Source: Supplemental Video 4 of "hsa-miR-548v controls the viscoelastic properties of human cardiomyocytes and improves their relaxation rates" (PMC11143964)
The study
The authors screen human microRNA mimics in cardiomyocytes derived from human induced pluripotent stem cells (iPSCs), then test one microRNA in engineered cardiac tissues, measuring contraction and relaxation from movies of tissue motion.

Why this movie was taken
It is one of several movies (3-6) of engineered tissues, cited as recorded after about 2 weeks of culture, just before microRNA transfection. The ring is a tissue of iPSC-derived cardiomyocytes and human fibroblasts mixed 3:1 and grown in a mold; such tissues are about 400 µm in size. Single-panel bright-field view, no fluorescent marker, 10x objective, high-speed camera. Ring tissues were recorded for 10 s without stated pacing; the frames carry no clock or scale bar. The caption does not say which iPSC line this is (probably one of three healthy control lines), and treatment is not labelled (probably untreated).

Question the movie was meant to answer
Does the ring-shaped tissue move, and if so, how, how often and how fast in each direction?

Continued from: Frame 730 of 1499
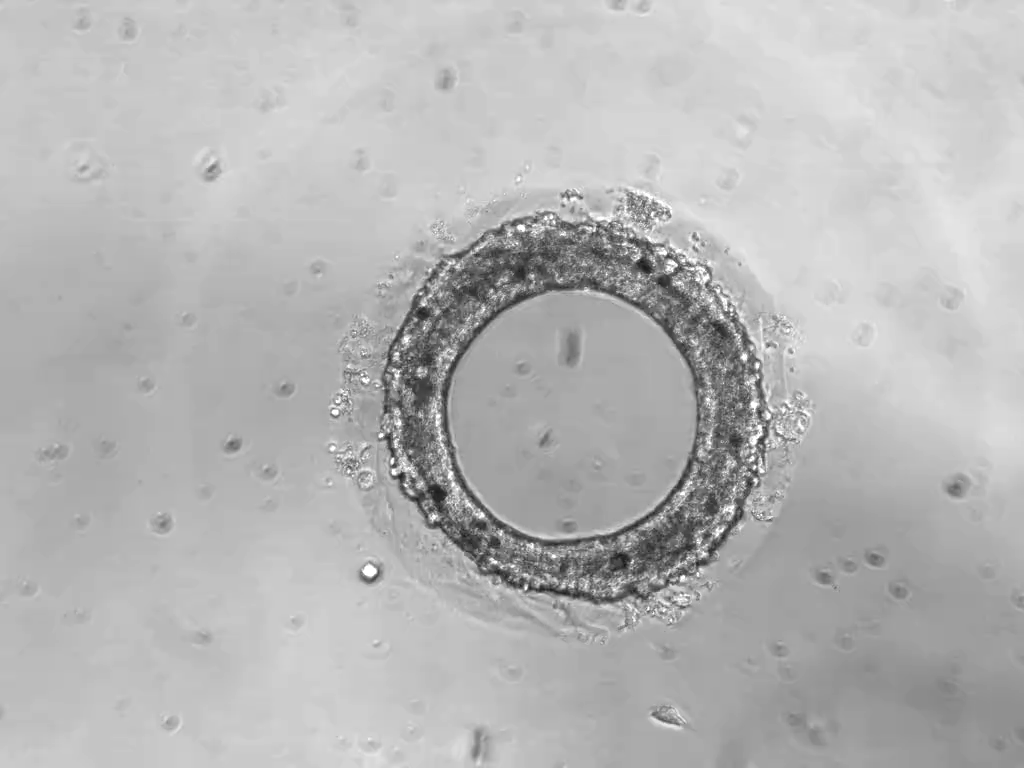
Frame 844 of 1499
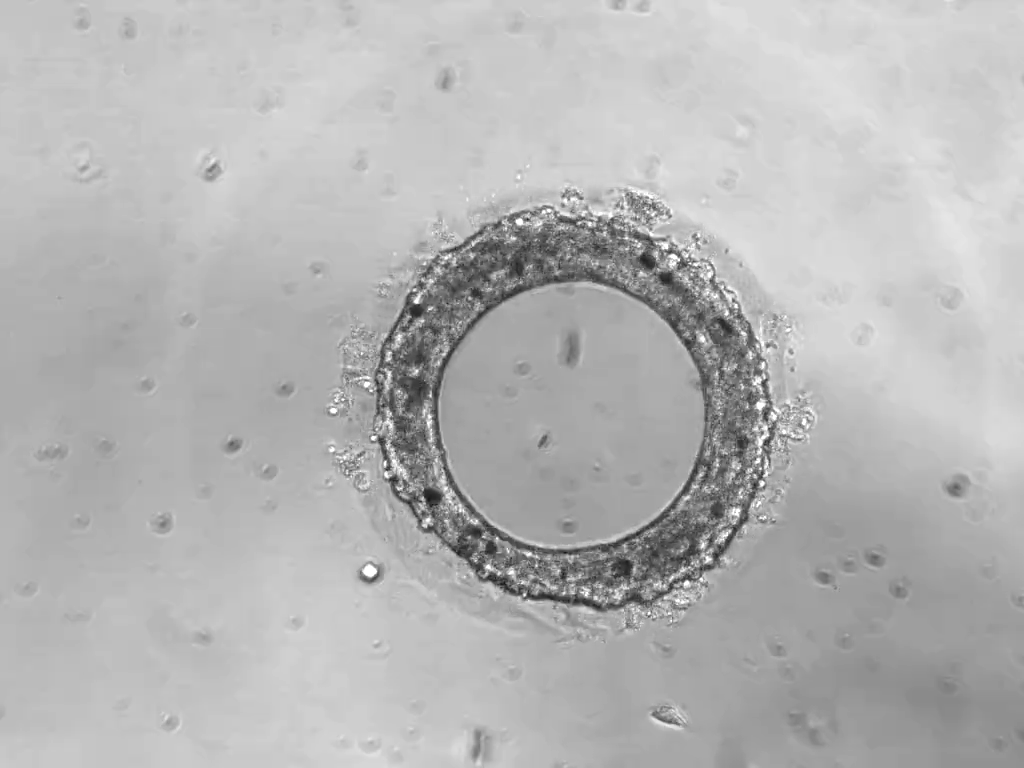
The ring finishes its seventh relaxation, rests, and is caught partway through its eighth beat. The cardiomyocytes were still shortening slightly at frame 730: the opening reaches 17% narrower near frame 736, as in every beat so far, and has regained about two-fifths of its lost diameter by frame 749; by frame 768 the cardiomyocytes are back almost at rest length. They hold it through frame 825 with no aftercontraction, which suggests calcium stays low throughout diastole.

At frame 844 the opening is about 10% narrower, three-fifths of the usual excursion. This is probably still shortening, because earlier beats stayed near their peak for longer than the time available since frame 825. The opening is already circular, so no arc has clearly contracted ahead of the rest. In iPSC-derived cardiomyocytes, conduction is around 10–20 cm/s and similar rings are about 1.13 mm around (PMC11001295), so a wave would cross half such a ring in roughly 3–6 ms, about a frame or less if the recording spans 10 s, too brief to distort the shape.

Seven intervals average about 113–118 frames, still 76–79 beats per minute on that assumption.

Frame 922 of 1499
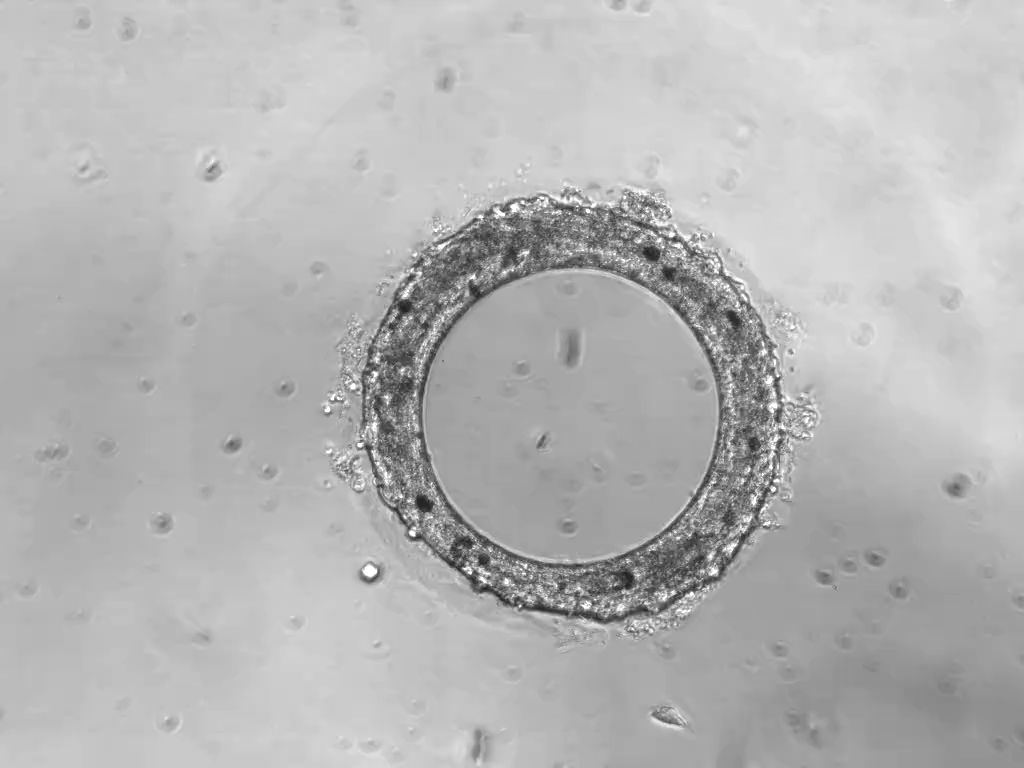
The ring completes its eighth beat and returns to diastole. The cardiomyocytes were still shortening at frame 844, confirming my earlier guess: by frame 857 the opening is about 16% narrower than at rest, up from 10%, so calcium-activated cross-bridges were still building force. By frame 870 the wall has regained about two-thirds of the lost diameter, evenly on all sides, and by frame 883 it is back at rest length. Relaxation again looks tissue-wide, probably because the coupled cells repolarize together.

At frame 857 the opening has lost about 30% of its area, although the middle of the wall has shortened by only roughly a tenth in earlier beats. Wall thickening amplifies modest cell shortening, much as it helps a ventricle eject blood, though this ring pumps nothing.

From frame 883 to 922 the ring stays still, with no aftercontraction. The ninth beat has not begun; earlier intervals put it near frames 940–960.

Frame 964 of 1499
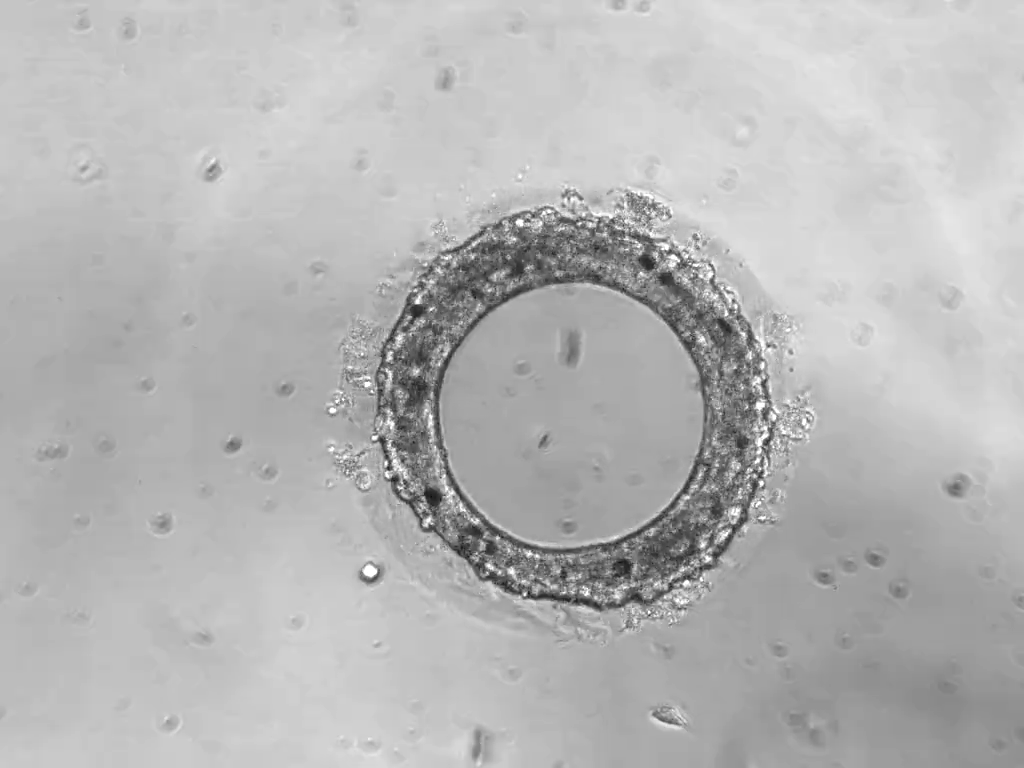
The ring rests until frame 957, then starts its ninth beat; by frame 964 the cardiomyocytes have narrowed the opening by about 10%, over three-fifths of the usual excursion. This is almost certainly the upstroke, since no earlier beat peaked and released within seven frames. All sides have moved in together, as expected if rapid conduction triggers calcium release nearly everywhere at once.

The upstroke outpaces any return seen so far. The opening narrows at up to about 2.4% of its diameter per frame here, whereas the fastest re-expansion of the earlier beats is about 1.1% per frame (roughly 3.6 against 1.7 diameters per second if the recording spans 10 s). Calcium release and cross-bridge recruitment therefore probably outpace calcium removal and force decay.

Eight intervals average 116–118 frames, or 76–78 beats per minute on that assumption. Frame 844 caught the eighth upstroke at nearly the same excursion, so this last cycle was about 120 frames, slightly long, probably from ordinary pacemaker variability.

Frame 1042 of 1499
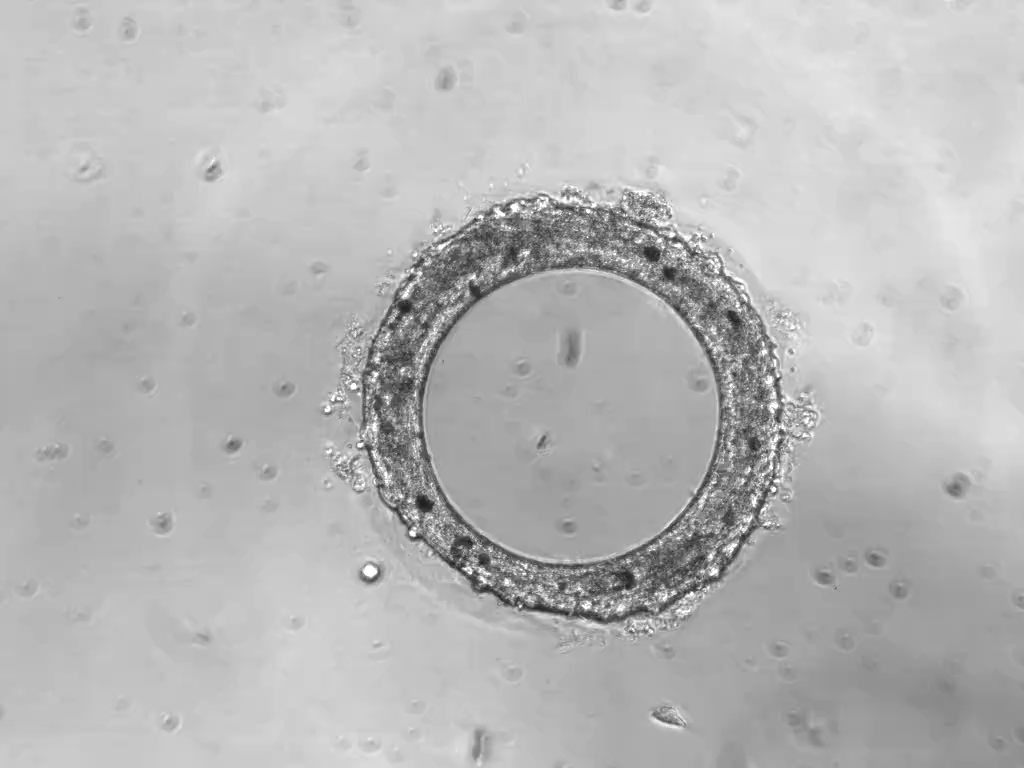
The ring completes its ninth beat and returns to rest. The cardiomyocytes were indeed still shortening at frame 964: the opening goes from about 10% to 16% narrower by frame 977, regains roughly three-fifths of its lost diameter by frame 990, and is fully re-expanded by frame 1003. All sides again release together.

Frames 844 and 964 caught the eighth and ninth beats at nearly the same excursion, and their samples over the next 39 frames almost match. Despite the slightly long preceding cycle, peak shortening and return hardly change, so calcium release, reuptake and cross-bridge kinetics are probably very reproducible. Such stability would be a useful baseline for detecting a later change in relaxation.

The ninth twitch lasts 26–46 frames (about 0.17–0.31 s if the recording spans 10 s), leaving at least 60% of a typical cycle for diastole. The ring stays still through frame 1042, with no aftercontraction; earlier intervals put the tenth beat near frames 1073–1084.

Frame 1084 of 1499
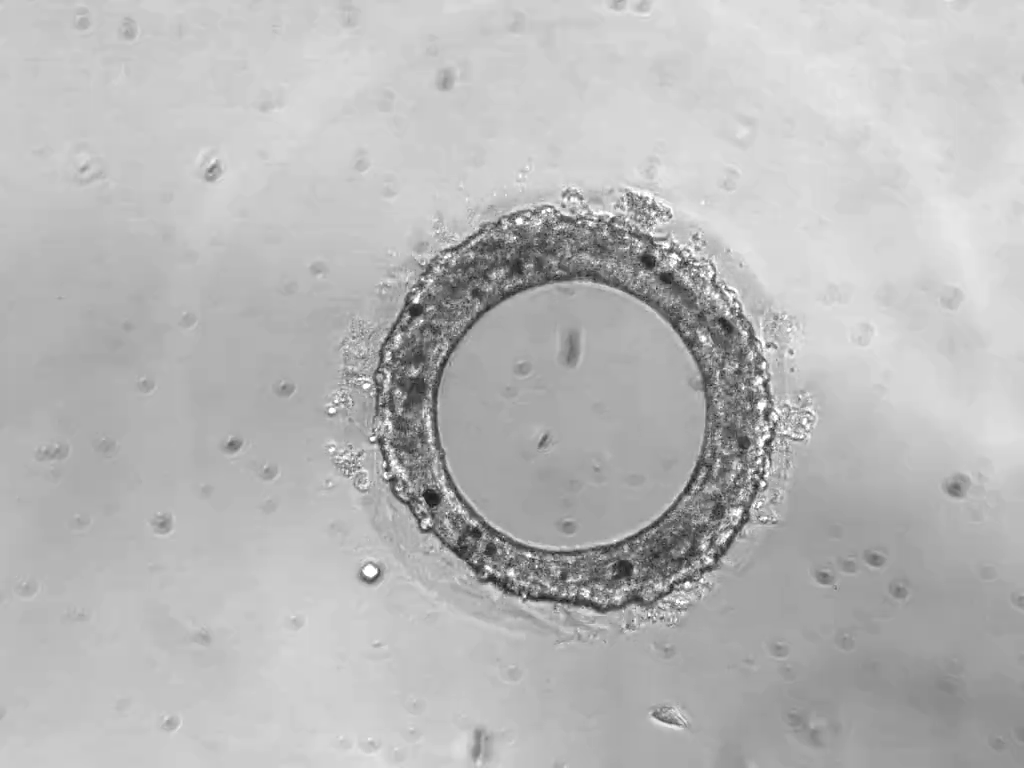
The ring stays in diastole through frame 1077, then fires its tenth beat. By frame 1084 the cardiomyocytes have narrowed the opening by about 9% in both directions, a little over half the usual excursion, so they are almost certainly still building force. The middle of the wall has shortened by about 6% within seven frames, or at least 1.2 lengths per second if the recording spans 10 s; most of that comes in the last three frames, at over 2 lengths per second. Reaching that on every side at once fits near-simultaneous calcium release and rapid cross-bridge recruitment.

Frames 844, 964 and 1084 catch three beats at nearly the same point, so the last two cycles each took about 120 frames (75 beats per minute on that assumption), against an average of 115–118 for the first seven. The slightly long cycle I put down to ordinary variability has therefore repeated. The pacemaking cells may be depolarizing a little more slowly, perhaps from slight cooling, though the shift is only 2–4%.

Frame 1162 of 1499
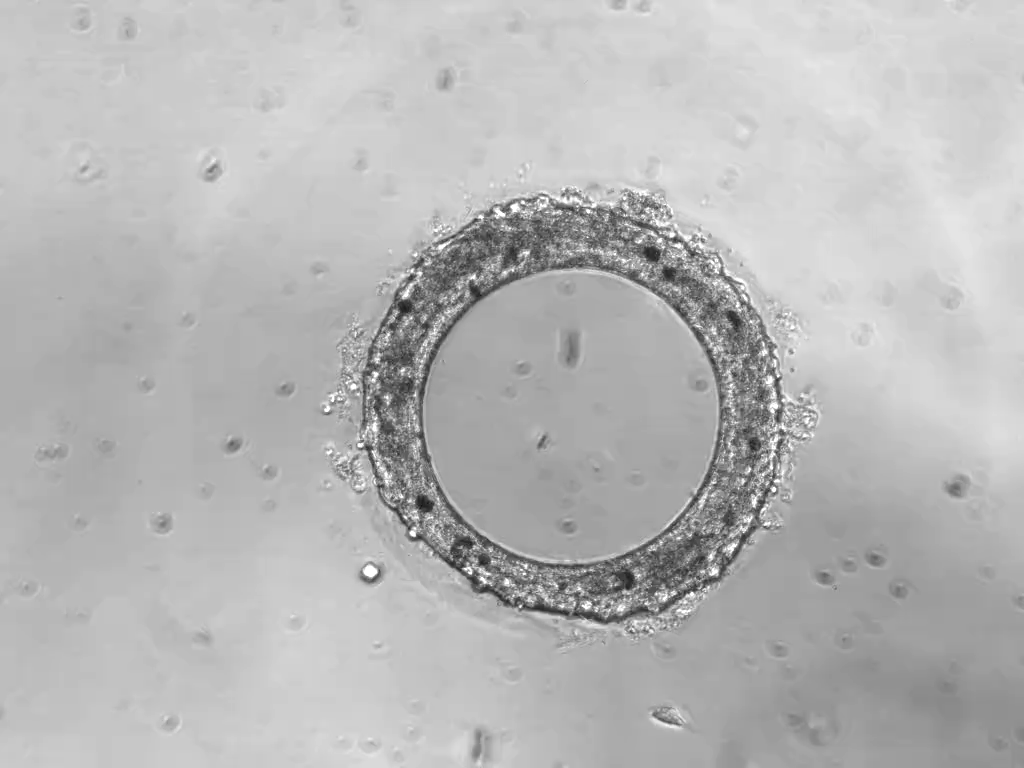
The ring completes its tenth beat and settles back into diastole. The cardiomyocytes were indeed still building force at frame 1084: the opening goes from about 9% to 16% narrower by frame 1097, regains about three-fifths of its lost diameter by frame 1110 on all sides, and is back at rest size by frame 1123.

The wall passes half of its excursion shortly before frame 1084 on the way in and shortly before frame 1110 on the way out. The twitch is therefore about 25 frames wide at half height, or 0.17 s if the recording spans 10 s. That width probably reflects how long calcium keeps the thin filaments switched on, plus the delay in cross-bridge detachment.

The match with the ninth beat shows that the slightly longer cycle has not altered force or relaxation detectably. The ring stays still through frame 1162, without an aftercontraction; earlier cycles put the eleventh beat near frames 1192–1204.

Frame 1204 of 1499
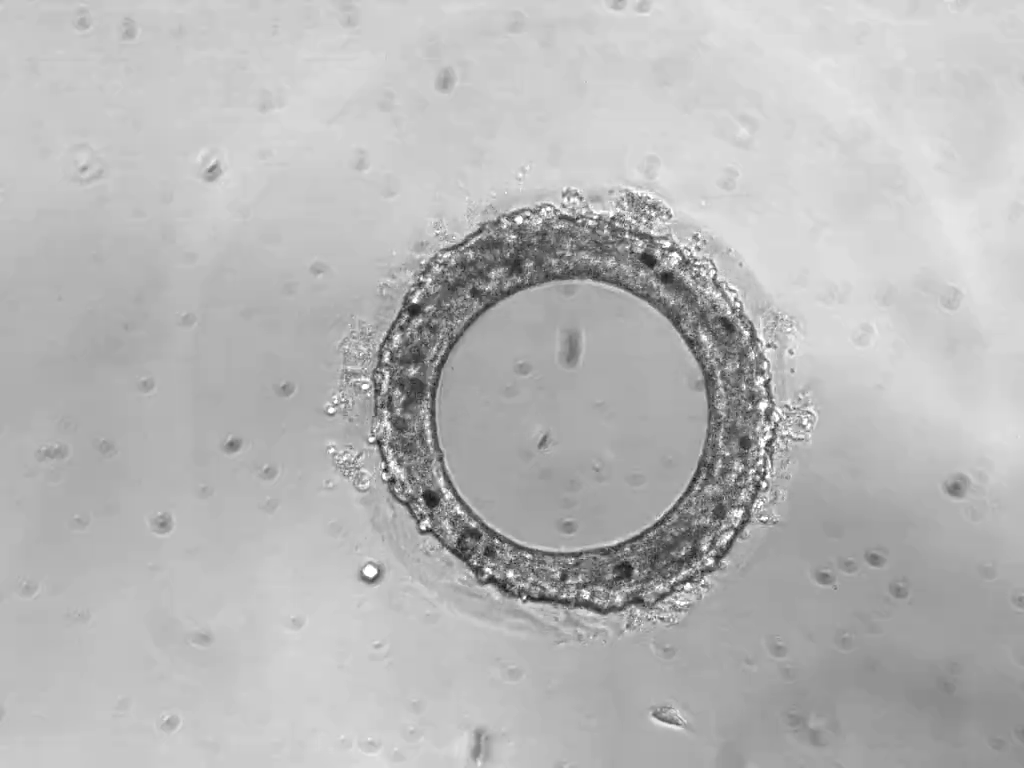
The ring stays relaxed through frame 1197, then fires its eleventh beat within the predicted window. By frame 1204 the cardiomyocytes have narrowed the opening by about 8% along both axes, roughly half the usual excursion. Since the wall was still at rest seven frames earlier, it is almost certainly still shortening, with calcium recruiting cross-bridges on every side at once.

A third successive cycle has therefore lasted about 120 frames (75 beats per minute if the recording spans 10 s), making a small sustained slowing more likely than chance variation. Frames 844, 964, 1084 and 1204 catch the upstroke at about 10, 10, 9 and 8%, so each cycle may slightly exceed 120 frames; a marginally slower upstroke would look similar. The change is probably in the pacemaking cells' drift toward threshold, but the movie cannot show its cause.

The still wall before the beat again shows no detectable tension building ahead of the triggered twitch.

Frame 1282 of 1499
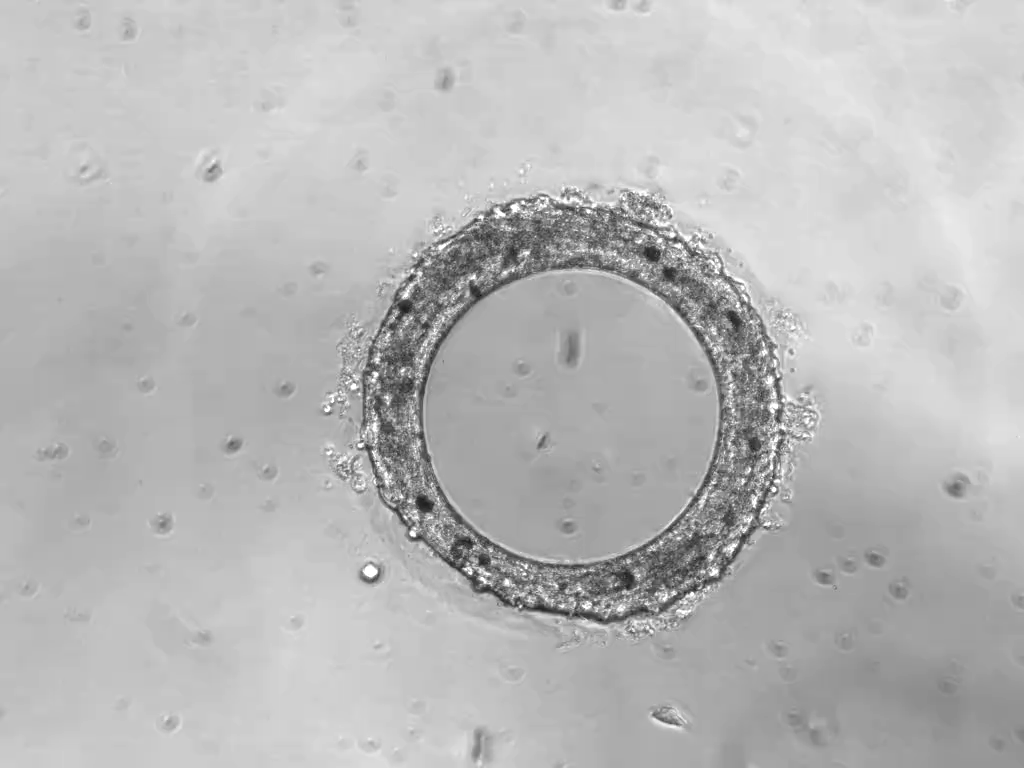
The ring completes its eleventh beat and returns to diastole. The cardiomyocytes were indeed still building force at frame 1204: the opening goes from about 8% to 16% narrower by frame 1217, is back to about 8% by frame 1230, and reaches rest size by frame 1243.

Frames 1204 and 1230 catch the wall at nearly the same length in opposite states. At the first, calcium is probably high and recruiting cross-bridges. At the second, calcium has probably largely fallen and the remaining cross-bridges are detaching while elastic elements push outward. Their separation gives a half-height width of about 26 frames (0.17 s if the recording spans 10 s), matching the tenth beat.

Re-expansion is slightly less advanced than at frame 1110, as the upstroke was, so the whole twitch probably came a frame or so later rather than the upstroke alone slowing. The ring then stays still through frame 1282; earlier cycles put the next beat near frames 1312–1324.

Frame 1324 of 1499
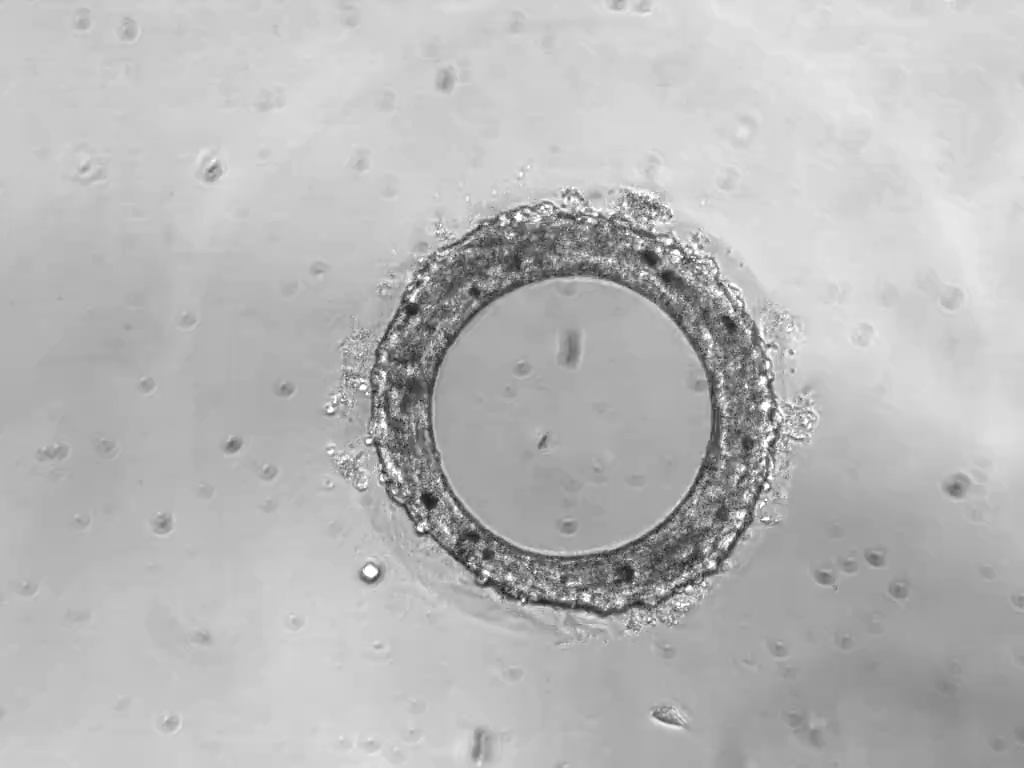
The ring stays in diastole through frame 1317, then fires its twelfth beat. By frame 1324 the cardiomyocytes have narrowed the opening by about 6%, just over a third of the usual excursion; since the wall was at rest seven frames earlier, it is almost certainly still shortening.

This is the earliest point of an upstroke caught so far, when a lagging arc should be easiest to see. The opening is nevertheless circular, its centre unmoved, so activation probably reaches the whole band within a frame or two, as expected from gap-junction conduction.

Frames 844, 964, 1084, 1204 and 1324 catch upstrokes at about 10, 10, 9, 8 and 6%. With beat shape otherwise unchanged, this supports cycles now slightly above 120 frames, perhaps 121 (about 74 beats per minute if the recording spans 10 s). The pacemaking cells therefore probably reach threshold slightly later each time, although a slower early upstroke remains possible.

